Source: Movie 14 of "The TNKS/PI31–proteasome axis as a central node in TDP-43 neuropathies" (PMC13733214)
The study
The authors use cell lines, cultured mouse neurons and Prp-TDP-43 A315T transgenic mice, which carry a familial ALS mutation, to ask how TDP-43 and the enzyme TNKS relate to proteasome activity and to proteasome transport in axons.

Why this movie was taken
It is one of four movies of the transgenic plus inhibitor condition, in a set comparing wild-type and transgenic neurons with DMSO or XAV939. Primary motor neuron cultures from E12.5 transgenic spinal cord (about 60% of cells ChAT-positive) were given 2 µM XAV939, a TNKS inhibitor, for 15 h, then 1 µM MV151 for 1 h, and filmed live at DIV6. Red is MV151, a probe that binds active 20S proteasomes. Thin pale or yellow lines are probably software tracks. Single panel, spinning-disc confocal. Scale bar 10 µm. The clock runs 0:00 to 3:00, apparently min:s; the methods state 0.5 s per frame, but many frames in the file are repeats.

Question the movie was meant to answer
Do labelled proteasomes move along axons under this condition, and if so in which direction, how far and how fast?

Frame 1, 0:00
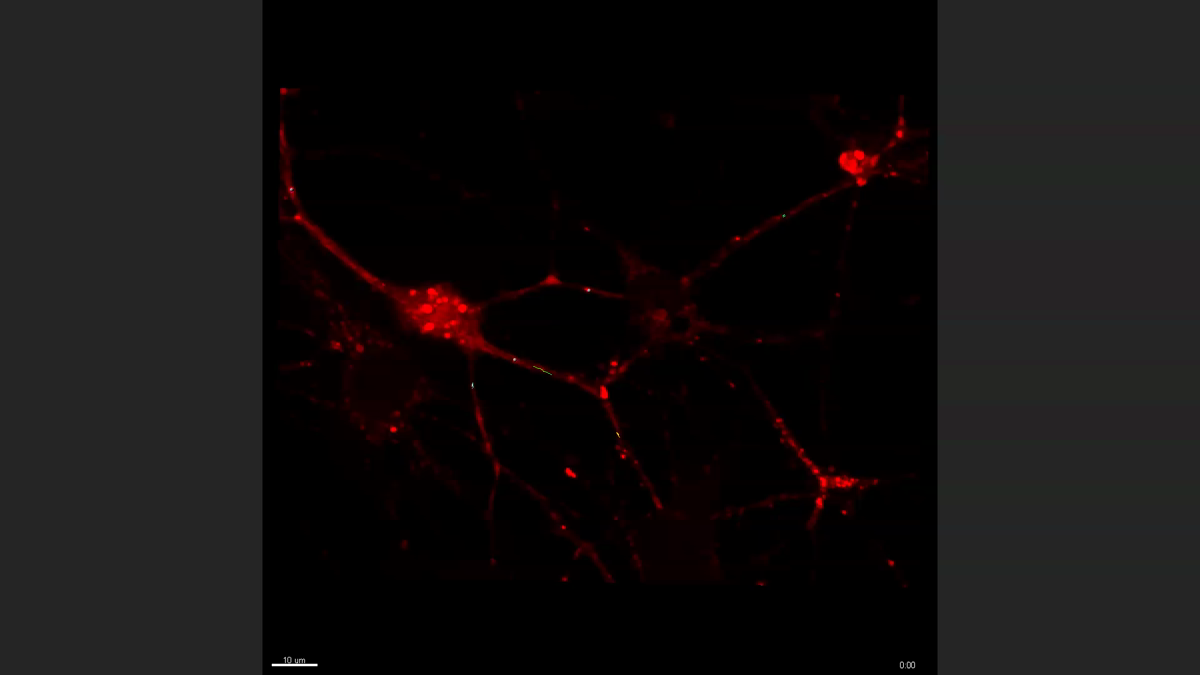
These are motor neurons from mutant TDP-43 spinal cord, cells that must supply protein-degrading machinery to sites far from the soma. Proteasomes destroy ubiquitin-tagged proteins. In other work, proteasomes travel along axonal microtubules in both directions, driven by kinesin and dynein, and PI31 can couple them to dynein through its light chains. TNKS binds PI31, so inhibiting it with XAV939 could alter proteasome activity, motor coupling or both; the filming asks whether labelled particles move, which way and how fast.

At the start, the best-labelled neuron carries MV151 diffusely through its soma and along several branching neurites, so active proteasomes probably already occupy these processes. Discrete puncta sit along the shafts and at branch points, candidates for cargo or for stationary pools. The soma also holds round bodies 1–2 µm wide, far larger than a single proteasome; they could be proteasome clusters, or probe trapped in endosomes or lysosomes. Neighbouring cells label much more weakly, which may reflect cell type, probe uptake or focal depth.

A still frame cannot show transport, and the short track lines are software output. Without an axon marker, no process can be called axon or dendrite with certainty, though position relative to the bright soma offers a provisional outward direction.

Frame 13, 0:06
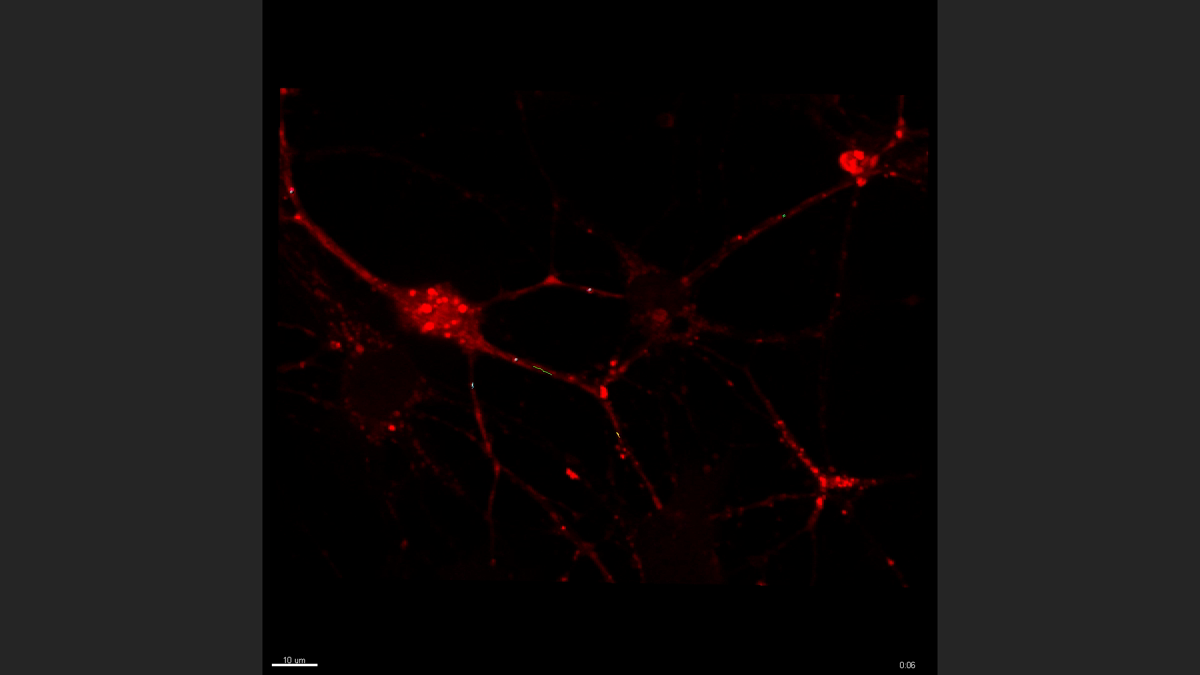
One carrier of active proteasomes is already running, while the labelled structures of the brightest neuron hold still. On the thin process that leaves the compact bright cell body at the far end of the central neuron's long upper neurite, a small punctum travels about 6 µm in these six seconds, away from that cell body and toward the distant branched cluster. Near 1 µm/s in one direction, this is too fast and straight for diffusion or neurite drift, so a microtubule motor probably carries it. Kinesin is likely if the process grows out of that cell body, which is not proven.

The puncta along the brightest neuron's neurites, the large one at its branch point and the round bodies in its soma keep their places to within a fraction of a micrometre. They are paused, tethered or confined for now, perhaps docked on organelles or held in larger assemblies. Six seconds is too short to call them permanently immobile, and single proteasomes within the diffuse shaft signal could move unresolved.

Faint neurites sharpen all at once at 0:06, an encoding step and not proteasomes arriving. Motor-driven transport therefore occurs under XAV939, though nothing here measures the drug's effect.

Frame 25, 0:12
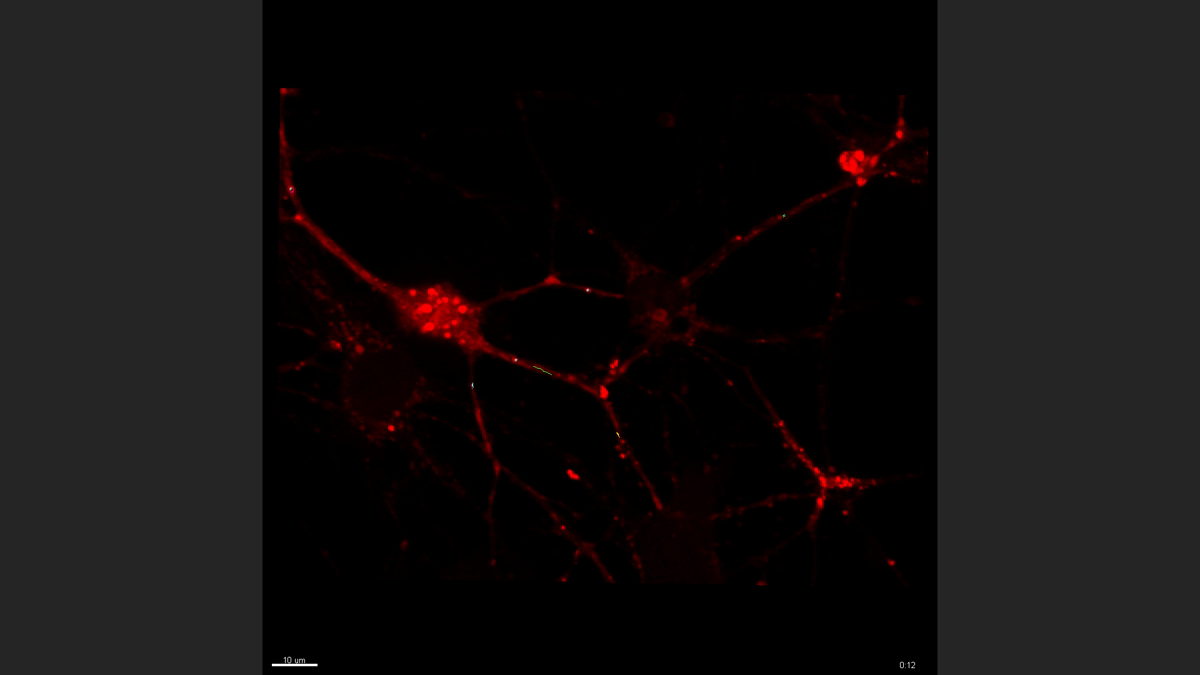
The fast carrier keeps running, while the brightest neuron still shows little sustained transport. On the thin process leading away from the far bright cell body, the small punctum advances about another 5 µm at close to 1 µm/s, still toward the distant branched cluster. An uninterrupted run through both intervals fits a processive motor, with kinesin the likelier one if that cell body is its source.

On the neurite joining the bright soma to its neighbour, one spot shifts roughly 0.5 µm toward the bright soma by about 0:12. A track overlay sits on this spot, and a shift this small fits tethered jiggling as well as a brief motor step.

Beside the large branch-point punctum, a small neighbouring cluster becomes more elongated by 0:12 while the punctum itself holds its place. Its labelled bodies are probably rearranging locally without leaving the site.

The other prominent shaft puncta and the round somatic bodies stay in place, extending their pause to about 12 s. This supports docking or confinement, but without the DMSO cultures it cannot be attributed to XAV939.

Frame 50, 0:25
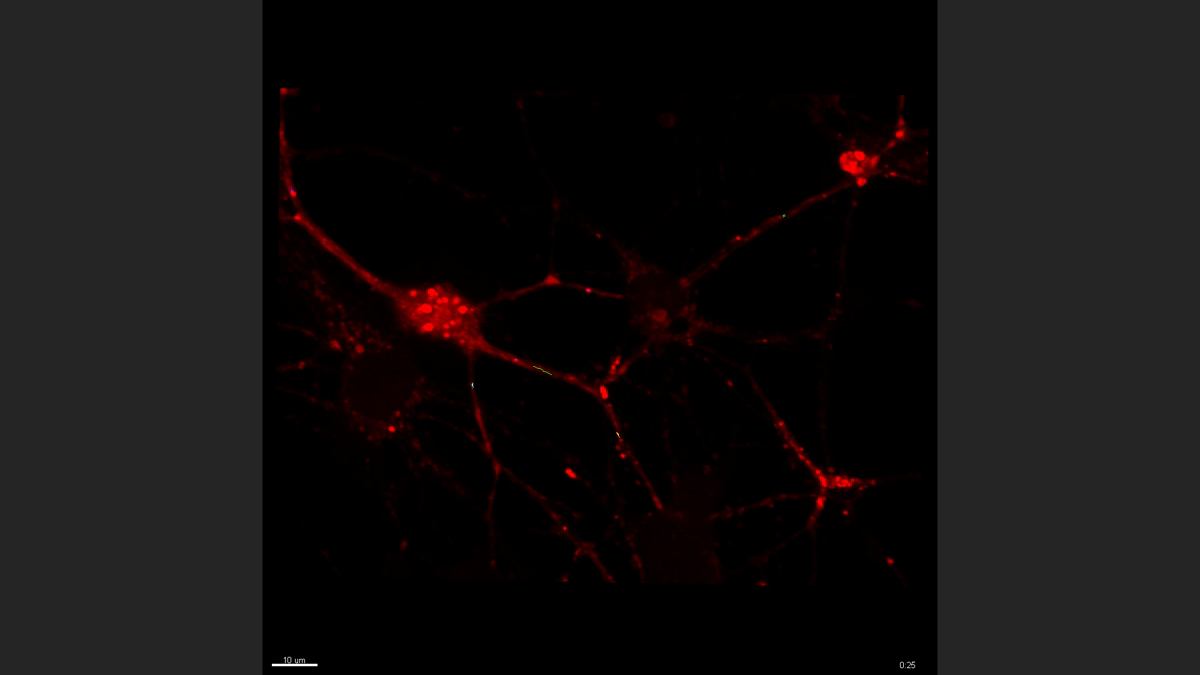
Several active proteasome carriers are now moving, at different speeds and in both directions. The fast punctum on the thin process beyond the far bright cell body covers about 15 µm more, passing a stationary punctum on the way. A second carrier leaves the site of that stationary punctum at about 0:16 and follows the same direction at roughly 0.5 µm/s. On another faint process, a punctum comes into view at 0:14 and travels inward about 10 µm toward the far bright cell body by 0:24, near 1 µm/s. Opposite directions on separate processes fit kinesin and dynein both being active, although microtubule polarity is unknown.

On the faint upper neurite of the central neuron, a small punctum creeps about 2 µm toward that soma, under 0.2 µm/s overall. If the neurite belongs to that neuron, this is slow retrograde movement, perhaps dynein working between pauses.

The spot that shifted earlier toward the brightest soma does not continue, most of that neuron's shaft puncta and somatic bodies stay put, and the cluster by the branch point only rearranges in place. Motor-driven movement is thus clearly possible under XAV939, but one culture cannot show whether the inhibitor changes its frequency or speed.

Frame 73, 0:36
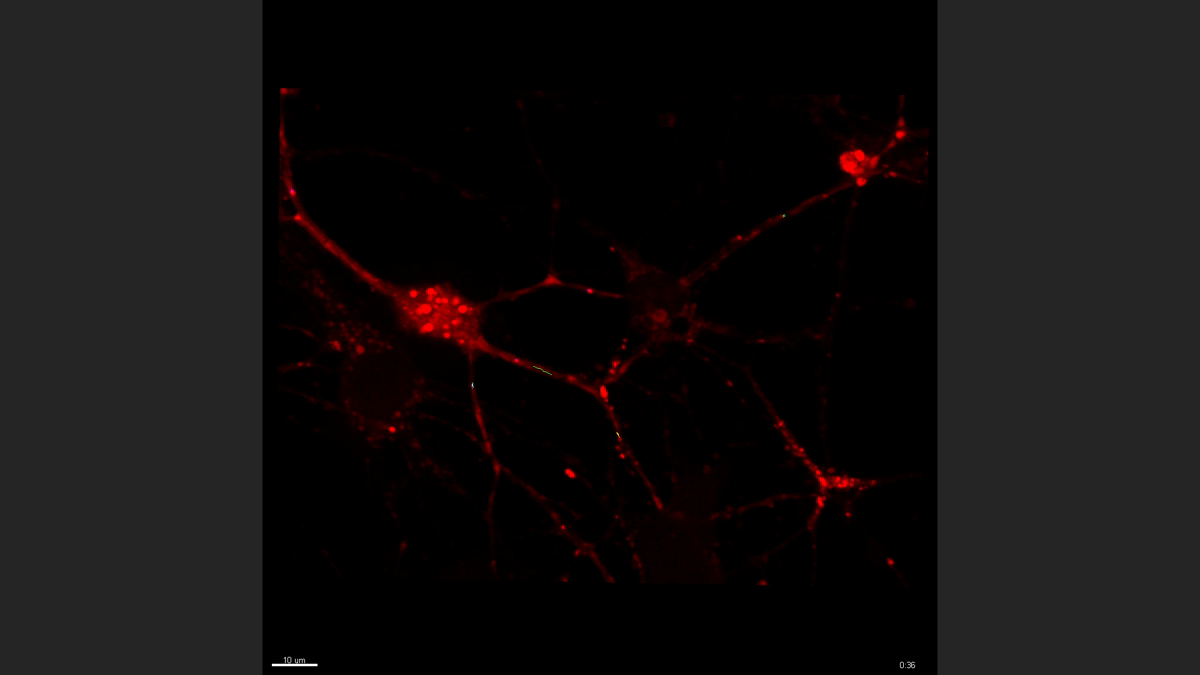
Active proteasome cargo is now clearly on the move at several sites. The cluster beside the branch-point punctum loosens from about 0:28 and releases two small puncta, which by 0:36 lie about 3 µm farther along, toward the weakly labelled central neuron, while two larger bodies stay behind. The two leave together, first at about 0.3 µm/s, so motors are probably drawing carriers out of a clustered pool, though a fragmenting endolysosome that had trapped probe could look similar at this stage. This revises the view that the cluster only rearranges in place.

On the central neuron's faint upper neurite, the creeping punctum advances another 4 µm toward the soma, mostly between 0:27 and 0:33. A much fainter punctum enters the far end of that neurite at 0:28 and runs more than 10 µm toward the soma by 0:36, at about 1.4 µm/s. On the thin neurite toward the distant branched cluster, another faint punctum moves about 8 µm inward at 0.5 µm/s, and on the long process from the far bright cell body both carriers continue outward.

The large branch-point punctum and the round somatic bodies stay put, so mobile and anchored pools coexist under XAV939.

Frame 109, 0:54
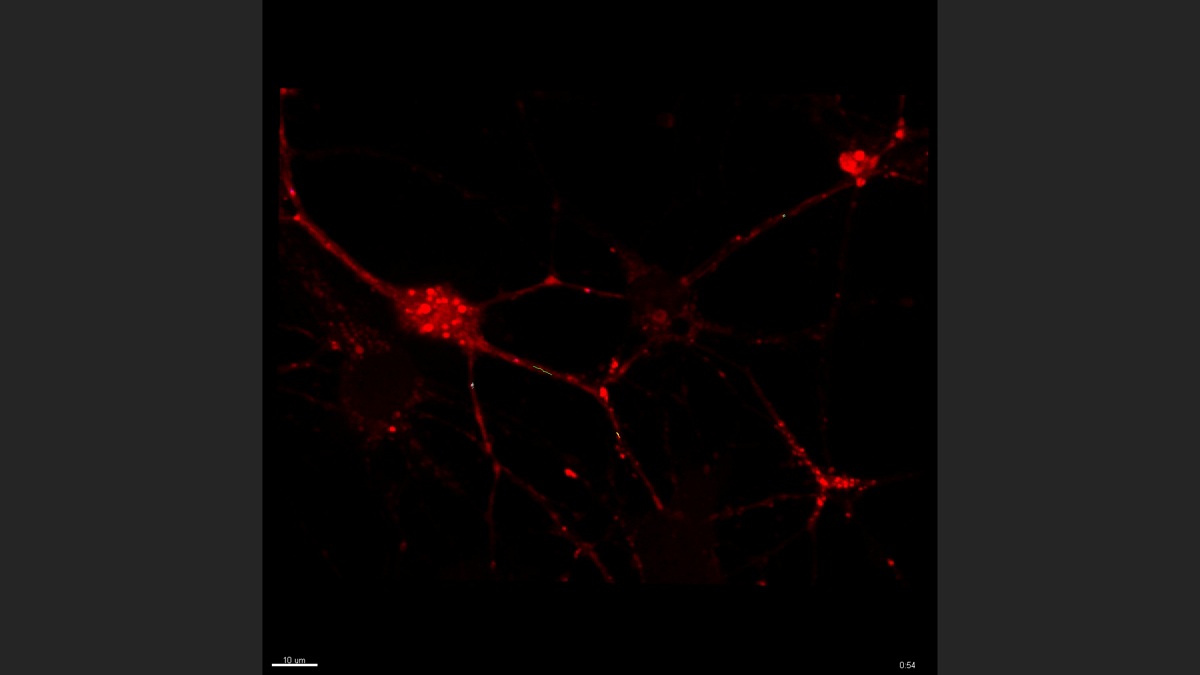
The pair of carriers released beside the branch point reaches the central neuron. From 0:36 it travels about 6 µm at just over 1 µm/s, arrives at the edge of that soma by about 0:41 and stops there, jostling as a close pair that sometimes merges into one spot. Arrival together at a cell-body border fits motor delivery, by dynein if the path is that neuron's own neurite. The two rear bodies hold their places beside the branch point, so the original cluster was several separable bodies.

On the upper neurite, the faint fast punctum runs on toward the central soma, about 23 µm more at roughly 1.4 µm/s. On the thin neurite toward the distant branched cluster, an inward carrier meets a stationary brighter punctum by about 0:45; from 0:49 a body leaves that site and moves about 2.5 µm toward the central soma. The two may have joined and moved on together, but overlap alone does not prove it. On the long process from the far bright cell body, the second outward carrier advances some 15 µm.

The large branch-point punctum and somatic bodies remain fixed at nearly a minute. Fainter neurites dim together, probably from bleaching or focus rather than lost proteasome activity.

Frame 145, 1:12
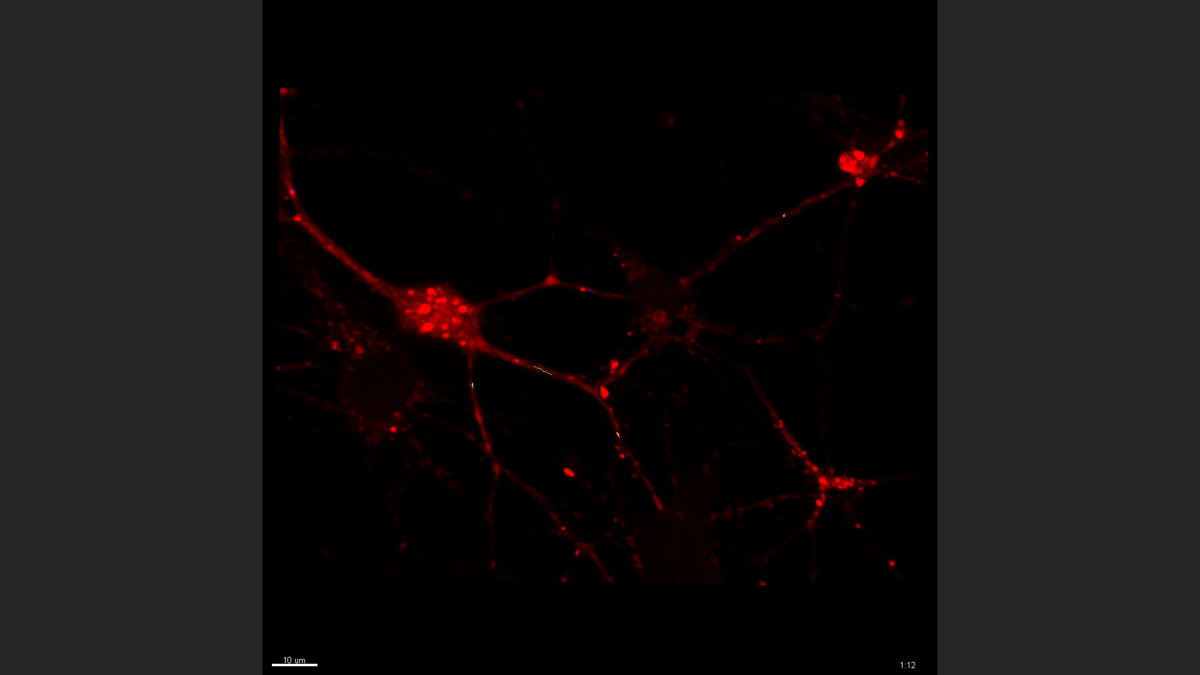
Transport toward the central soma continues from several neurites. On the thin neurite toward the distant branched cluster, the bright punctum that set off at 0:49 moves another 8 µm inward at about 0.4 µm/s and reaches the base of the soma by about 1:12. On the upper neurite, the fast faint carrier overtakes the slower punctum at about 0:56 and arrives at the soma near 1:00. Passing shows that the slow punctum does not block the process, which probably holds more than one microtubule track.

The pair delivered to the soma edge stays there until about 1:10, when one member separates and starts back toward the branch point. Reversal of direction on the same path is common for cargo that carries both motors, but a different motor set could also take over.

Beyond the distant branched cluster, a punctum moves about 3 µm outward. Between the bright soma and the central neuron, the overlaid punctum creeps about 1 µm toward the bright soma, at 0.06 µm/s; tethered drift or neurite movement could explain so slow a shift.

The retained bodies beside the branch point draw closer together without leaving. The large branch-point punctum and somatic bodies stay fixed, so moving and anchored cargo remain side by side.

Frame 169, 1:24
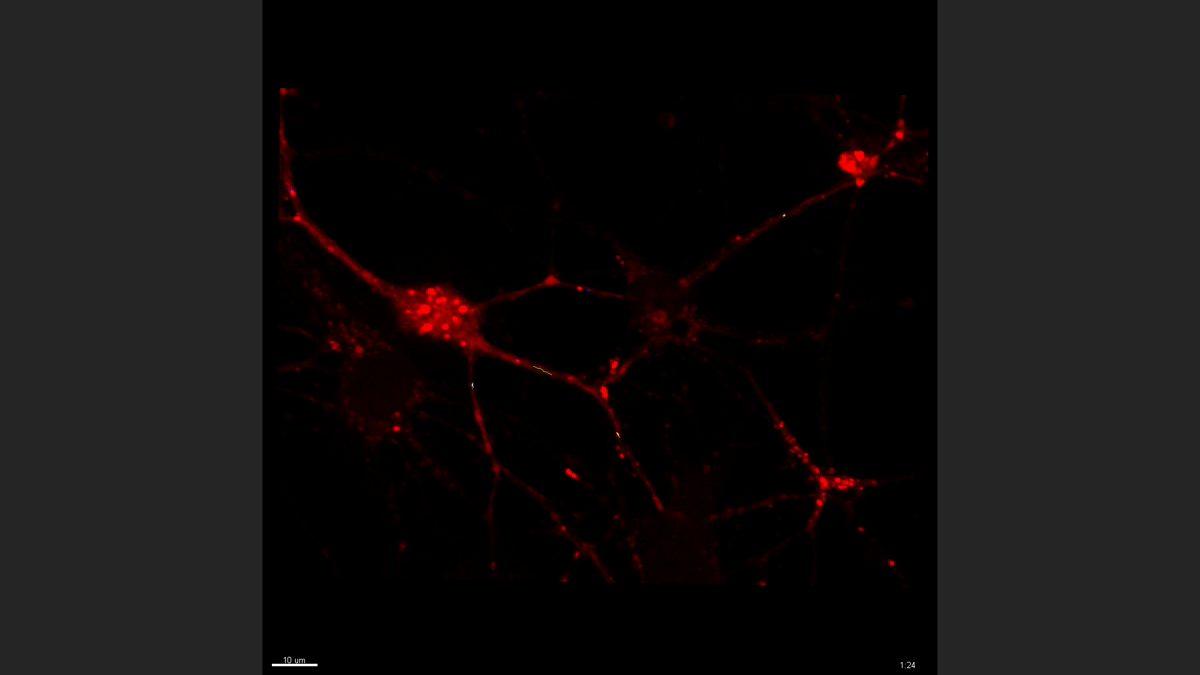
Carriers now leave the central neuron as well as reach it. The punctum that separated from the pair at the soma edge runs back about 6 µm at 0.7 µm/s and joins the retained bodies beside the branch point by about 1:20. A dimmer punctum then moves the opposite way over the same stretch, reaching the soma edge by 1:22 at about 1.4 µm/s. The branch-point pool and the central soma therefore exchange cargo both ways within a minute.

On the thin neurite toward the distant branched cluster, a faint punctum leaves the soma side at about 1:17 and has run some 11 µm outward by 1:24, near 1.6 µm/s, a speed that suggests kinesin if plus ends point outward. Near the far bright cell body, a punctum moves several micrometres outward along its faint process.

Other cargo creeps. The overlaid punctum between the bright and central neurons edges another 0.5 µm or so toward the bright soma, and the spot beyond the branched cluster about 1 µm outward. The isolated body below the branch point stretches by about 0.5 µm, no more than its usual fluctuation, which fits one flexible or rotating structure.

The large branch-point punctum and somatic bodies stay anchored.

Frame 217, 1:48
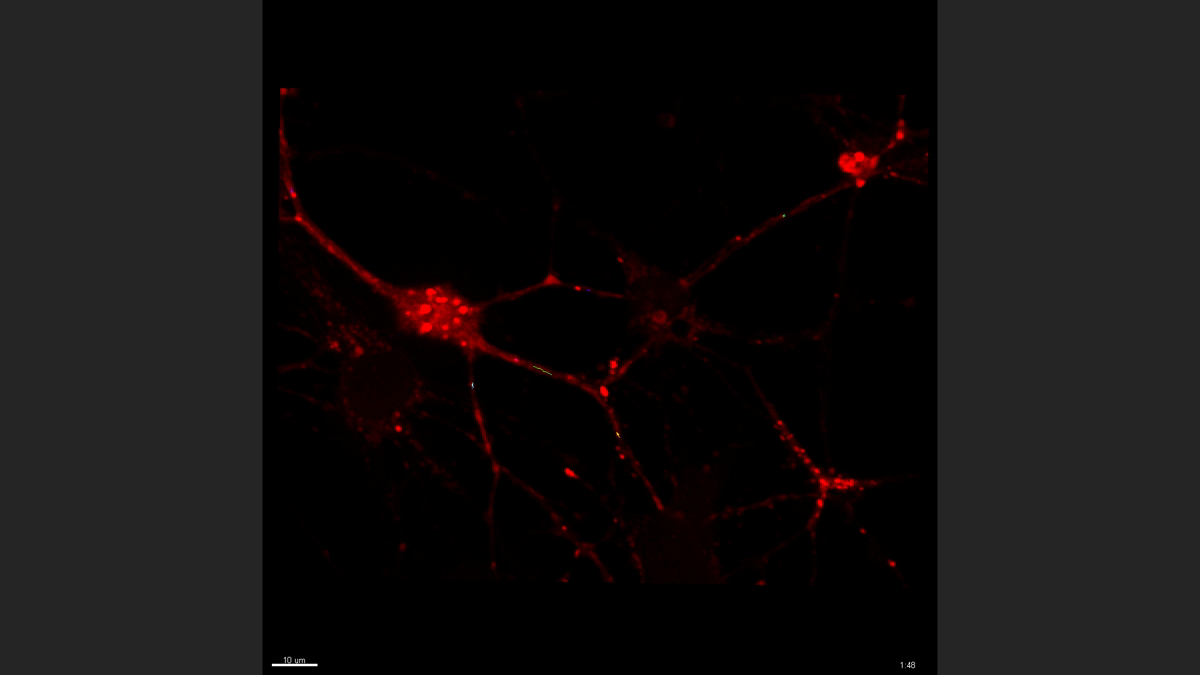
Active proteasome cargo keeps moving on the faint processes while the brightest neuron's largest bodies stay anchored. The outward carrier on the thin neurite reaches the beaded row beside the distant branched cluster by about 1:29 and is no longer resolved there. In that row a brighter punctum, still until 1:36, begins to move toward the central soma, about 3 µm by 1:42, and then slows. Start-and-stop movement over a few micrometres fits a motor working against a tether or a crowded process.

On the central neuron's lateral process, a faint punctum travels about 7 µm toward the soma at 0.3 µm/s, slow but steady enough to suggest motor transport. At 1:37 another punctum enters the faint process leading to the far bright cell body and runs about 8 µm inward at roughly 0.7 µm/s.

The overlaid punctum between the bright and central neurons shifts at most another 0.5 µm toward the bright soma, where slow drift is as plausible as dynein stepping. The retained bodies stay beside the branch point without releasing another string.

The large branch-point punctum holds and the somatic bodies at most jostle. Movements toward cell bodies dominate this interval, but whether XAV939 alters the balance needs the DMSO comparison.

